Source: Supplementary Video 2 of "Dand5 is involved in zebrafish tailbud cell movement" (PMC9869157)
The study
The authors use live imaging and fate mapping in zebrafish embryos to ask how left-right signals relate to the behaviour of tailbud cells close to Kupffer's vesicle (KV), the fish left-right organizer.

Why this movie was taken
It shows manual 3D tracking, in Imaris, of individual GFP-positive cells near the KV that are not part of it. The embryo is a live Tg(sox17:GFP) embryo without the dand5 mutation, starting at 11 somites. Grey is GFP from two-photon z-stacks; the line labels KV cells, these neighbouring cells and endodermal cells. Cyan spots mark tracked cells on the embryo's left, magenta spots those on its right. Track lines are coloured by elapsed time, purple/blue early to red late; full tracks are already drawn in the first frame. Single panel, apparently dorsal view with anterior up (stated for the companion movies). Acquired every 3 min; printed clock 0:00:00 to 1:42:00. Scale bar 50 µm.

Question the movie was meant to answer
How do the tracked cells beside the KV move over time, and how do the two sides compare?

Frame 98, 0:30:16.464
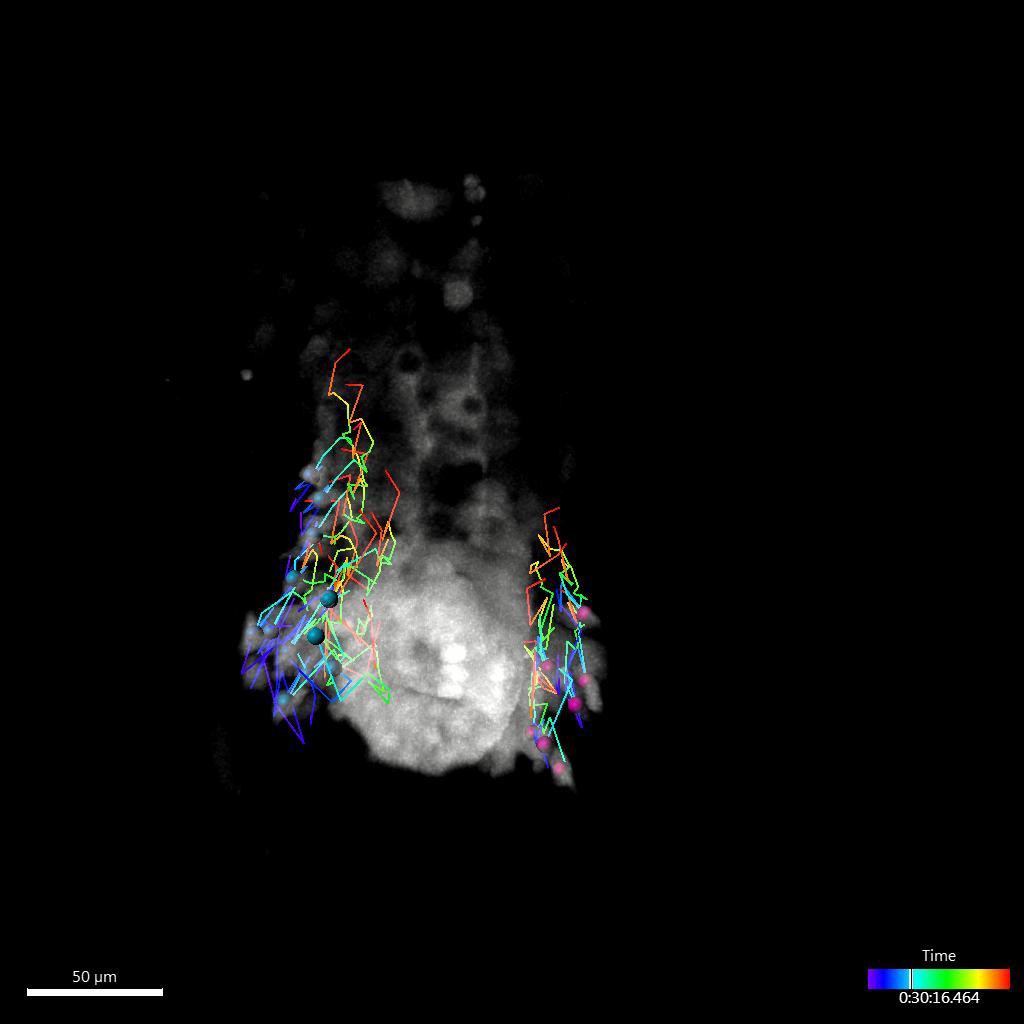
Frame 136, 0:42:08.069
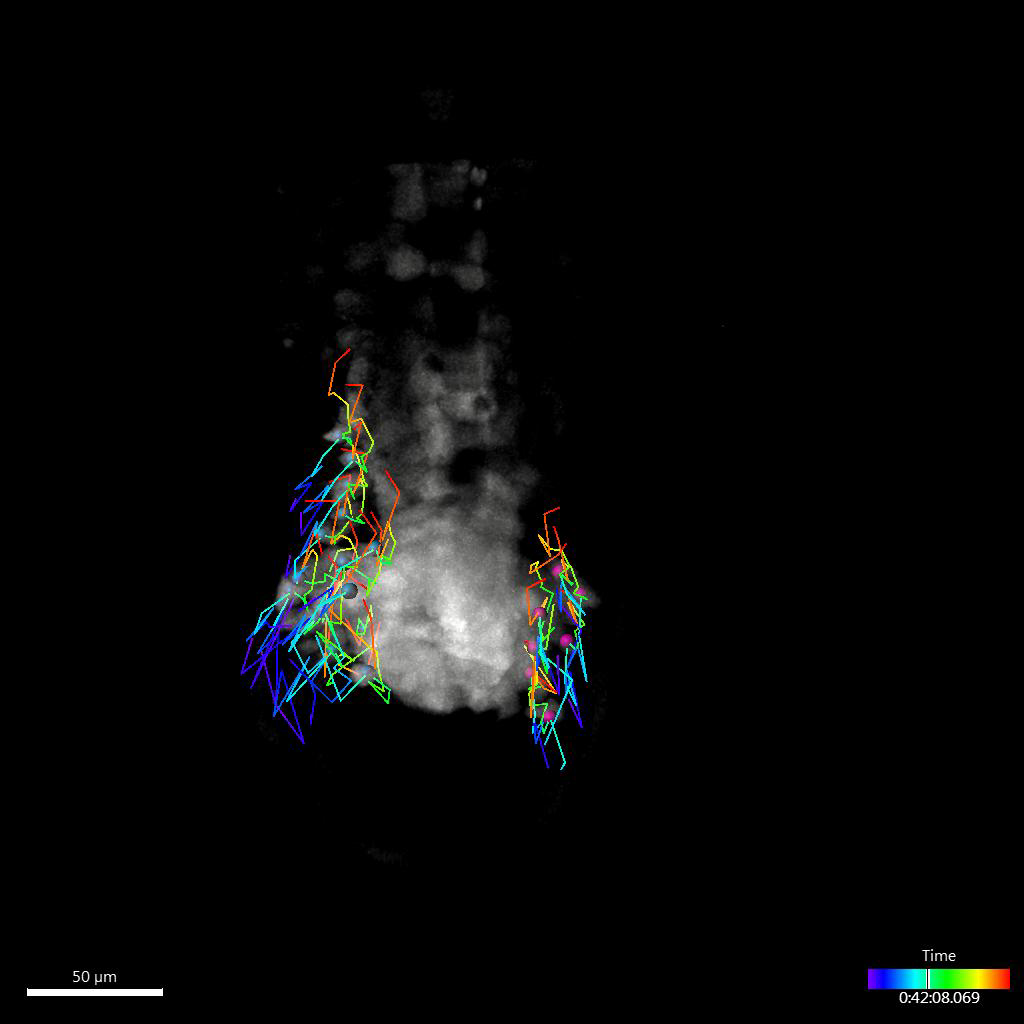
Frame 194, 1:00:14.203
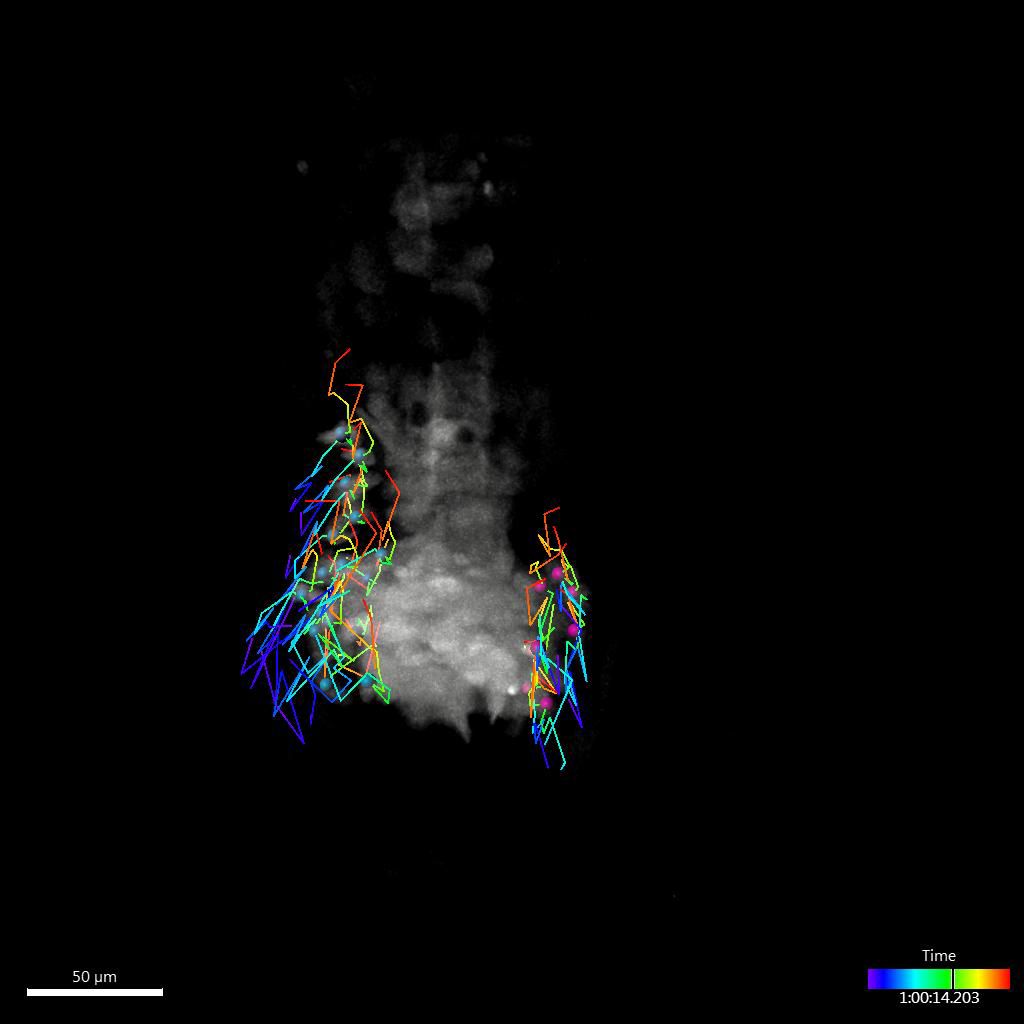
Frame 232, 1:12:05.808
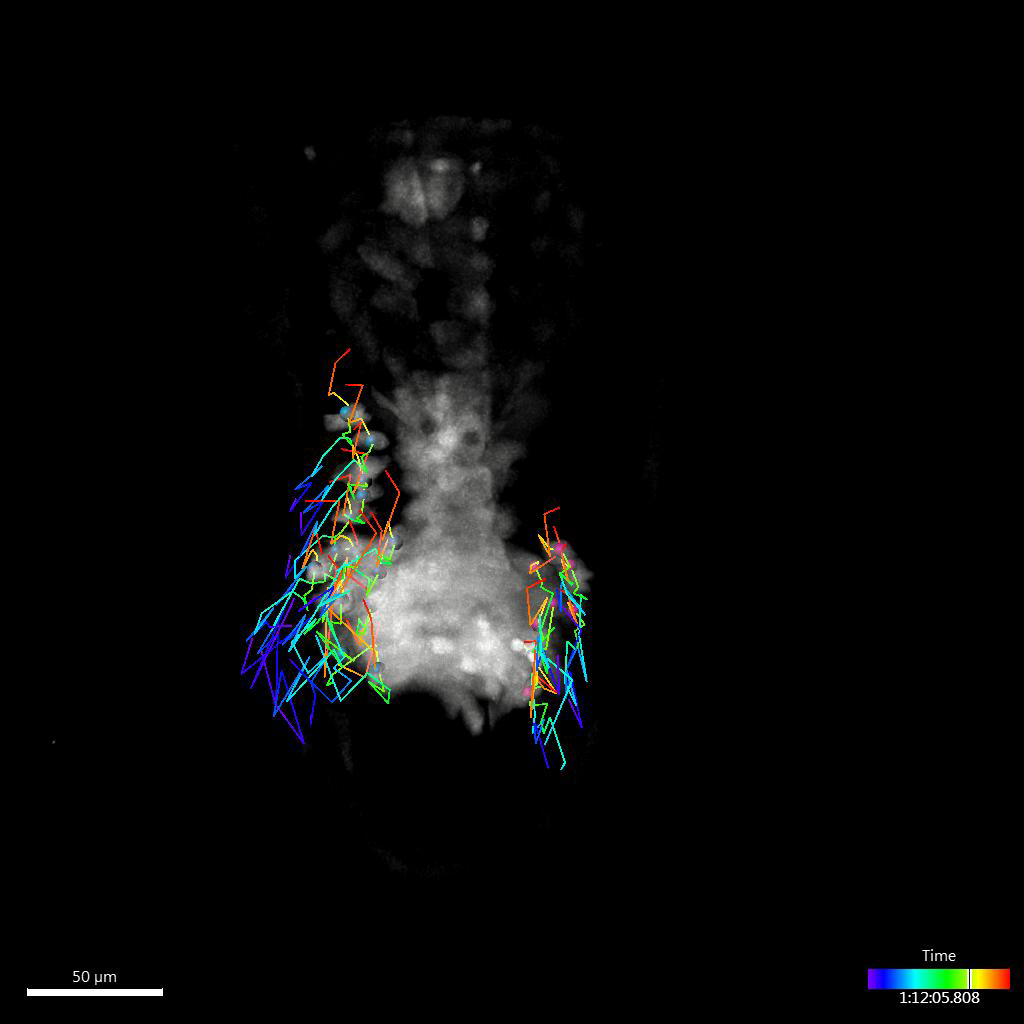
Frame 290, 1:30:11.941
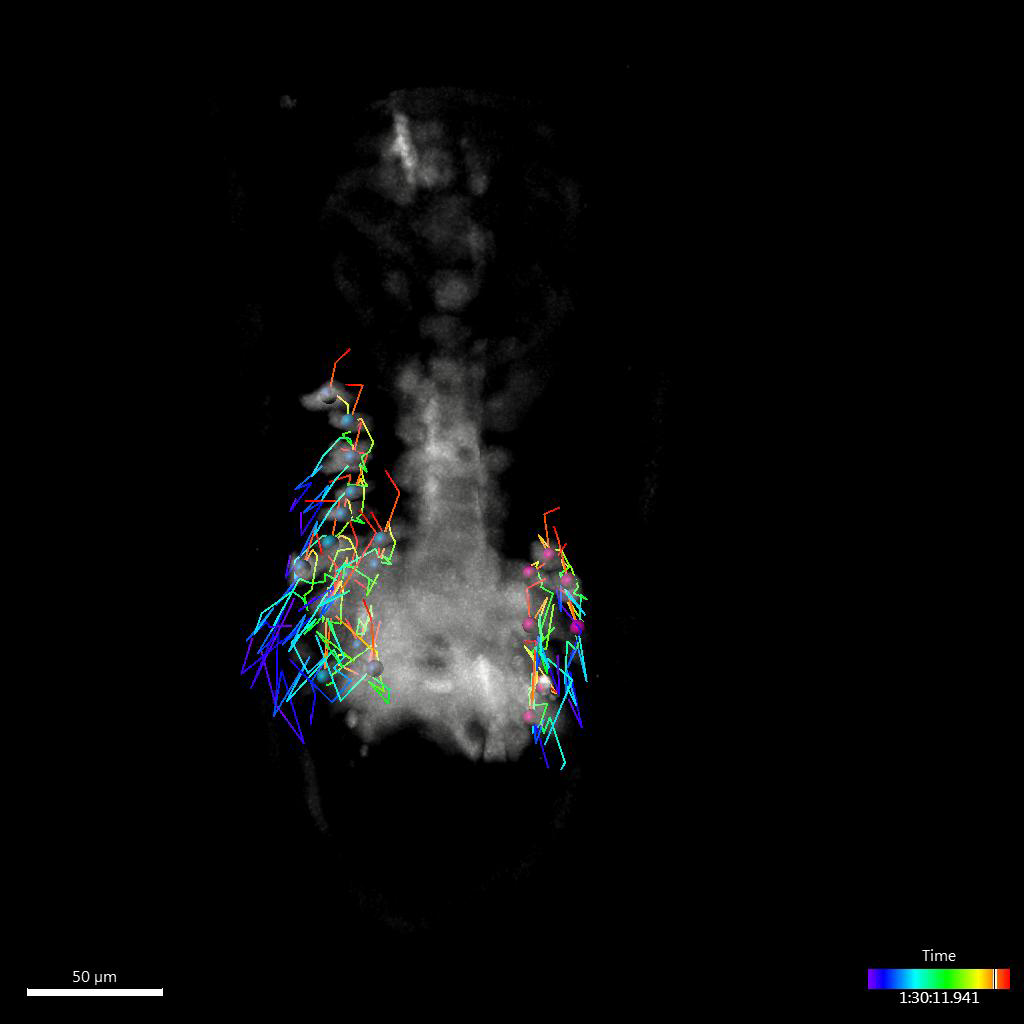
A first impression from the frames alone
Left neighbours funnel into a narrow shared lane and form a spaced single file. Seen: left cells begin as a broad, loose patch. By about 0:49-1:00 many lie along one narrow line beside the axis, and later they form a string of separate rounded or tapered cells. Many left tracks pass through the same narrow corridor. Right cells form no comparable string and stay bunched near the KV. Inference: the left cells may follow a physical track, such as a matrix-lined tissue boundary, or loosely follow one another. They could instead be combed into a file by shear against the axis sliding tailward. A starting position nearer the head, more tracked left cells and slight body roll could explain part of the asymmetry. The notes compare speed and forward gain; the shared path and spacing are a separate question.

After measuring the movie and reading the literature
Left cell file keeps order as axis slides
Beside the left-right organ of one zebrafish embryo, a short file of labelled cells forms on the left, and the four cells followed kept their order and most of their spacing for an hour while the body axis slid tailward past them; whether they reached that file along a shared track was not tested.

Several tests the claim needs could not be run: depth, early single-cell paths, matched right tracking, matrix label and ablation. What follows describes one embryo, and its cause is untested.

The left file exists. By about 42 min bright, rounded or tapered cells stand left of the axis; by 70-90 min four or five form a short column, while the right has two to four bunched near the KV. Video 1 shows it without overlays but looks like the same embryo. None of the other three movies shows a comparable file, though two are weak tests.

Funnelling is mixed. Left cells do shift about 20 um toward the midline and right cells only a few. But left spread falls only from a median of 9.9 to 7.6 um, within wide early scatter, and right cells are narrower throughout, about 5 um. The paper's 3D plot also has the wider x box on the left. The left column is longer, not uniquely narrow.

Four of four file cells followed in Video 1 for 60 min kept their order. Gaps of 6.2, 12.1 and 16.5 um became 7.4, 14.0 and 18.4 um, and the file lengthened 14%. The cells moved tailward 15-20 um in film coordinates while the axis beside them moved 49 um. Once formed, this file is thus not a stream of cells passing through the same places. Track overlap in the main movie is weak evidence for a shared path, since 4 of 4 axial blocks jump headward 16-25 um over the last two steps.

Whether the cells are carried or crawl is open. Anterior GFP tissue moved tailward more than the file (48-55 px against 26-41 px, frames 11-17), which would mean a small headward gain by the file. Transmitted light, tracked poorly, says the reverse. I favour cells held in presomitic mesoderm as the axis slides, at about 55%; the fate map supports that location (88% in tail somites), not the mechanism. The only right cell followed moved tailward by a similar amount, so no left-only mechanism is shown.

The paper shows the file in Fig. 1A and plots wider left spacing in six embryos (Fig. 1K). Retained order and axial slip were not found in the text read, but they are modest, from four cells in one embryo. Figs 3-9 and the supplementary images remain unopened.

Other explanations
1. Shared physical track or matrix boundary (about 12%). For: overlapping left tracks and the roughly 20 um shift toward the midline. Against, file stage only: 4 of 4 cells move together and none passes through the others' places; overlap in film coordinates is confounded by drift. Early stage untested; no matrix label.
2. Leader-following (about 8%). For: tapered, spaced cells. Against: no catching up or relay among 4 cells; 6 min sampling cannot show contacts.
3. Active headward crawling without a shared track (about 15%). For: small gain on anterior GFP tissue, lamellipodia in the paper. Against: transmitted-light reference (poor).
4. Strong combing by shear within the file (about 10%). For: 49 um axial movement. Against: file lengthens only 14%, and flat until the last two steps.
Separately, the left-right difference may reflect further-forward left starts, more left cells tracked (Fig. 1D) or body roll; roll was not tested.

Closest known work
Nearest and only paper opened: PMC9869157, the source. Same cells, file visible in Fig. 1A, wider left spacing in Fig. 1K, read as anterior migration. Left as new: retained order of 4 cells and their slip against the axis, in one embryo.
Abstract openings only, not opened: PMC7612712 (presomitic mesoderm elongates through compaction-extension; could narrow and lengthen a cell group). PMC7108867 (fibronectin at the neural tube-paraxial mesoderm interface where shear is highest; bilaterally symmetric). PMC8327291 (notochord expansion and axis elongation). PMC12633790 (presomitic mesoderm solidifies with falling cell speed). None of the openings seen describes a left single file.

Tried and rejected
Colour spot detection with static tracks included: track crossings were counted as cells; replaced by static subtraction, which still misses spots and may keep some false ones. Peak finding in Video 1: too many background peaks; replaced by template matching. Transmitted-light tracking: low correlation. Right paraxial GFP block: jumps between structures. Anterior GFP paraxial blocks: usable only from about frame 11, and they go against full passivity. Video 1 as an independent repeat: rejected. An earlier draft put passive carrying at about 75% and in the title; lowered because the two tissue references disagree.

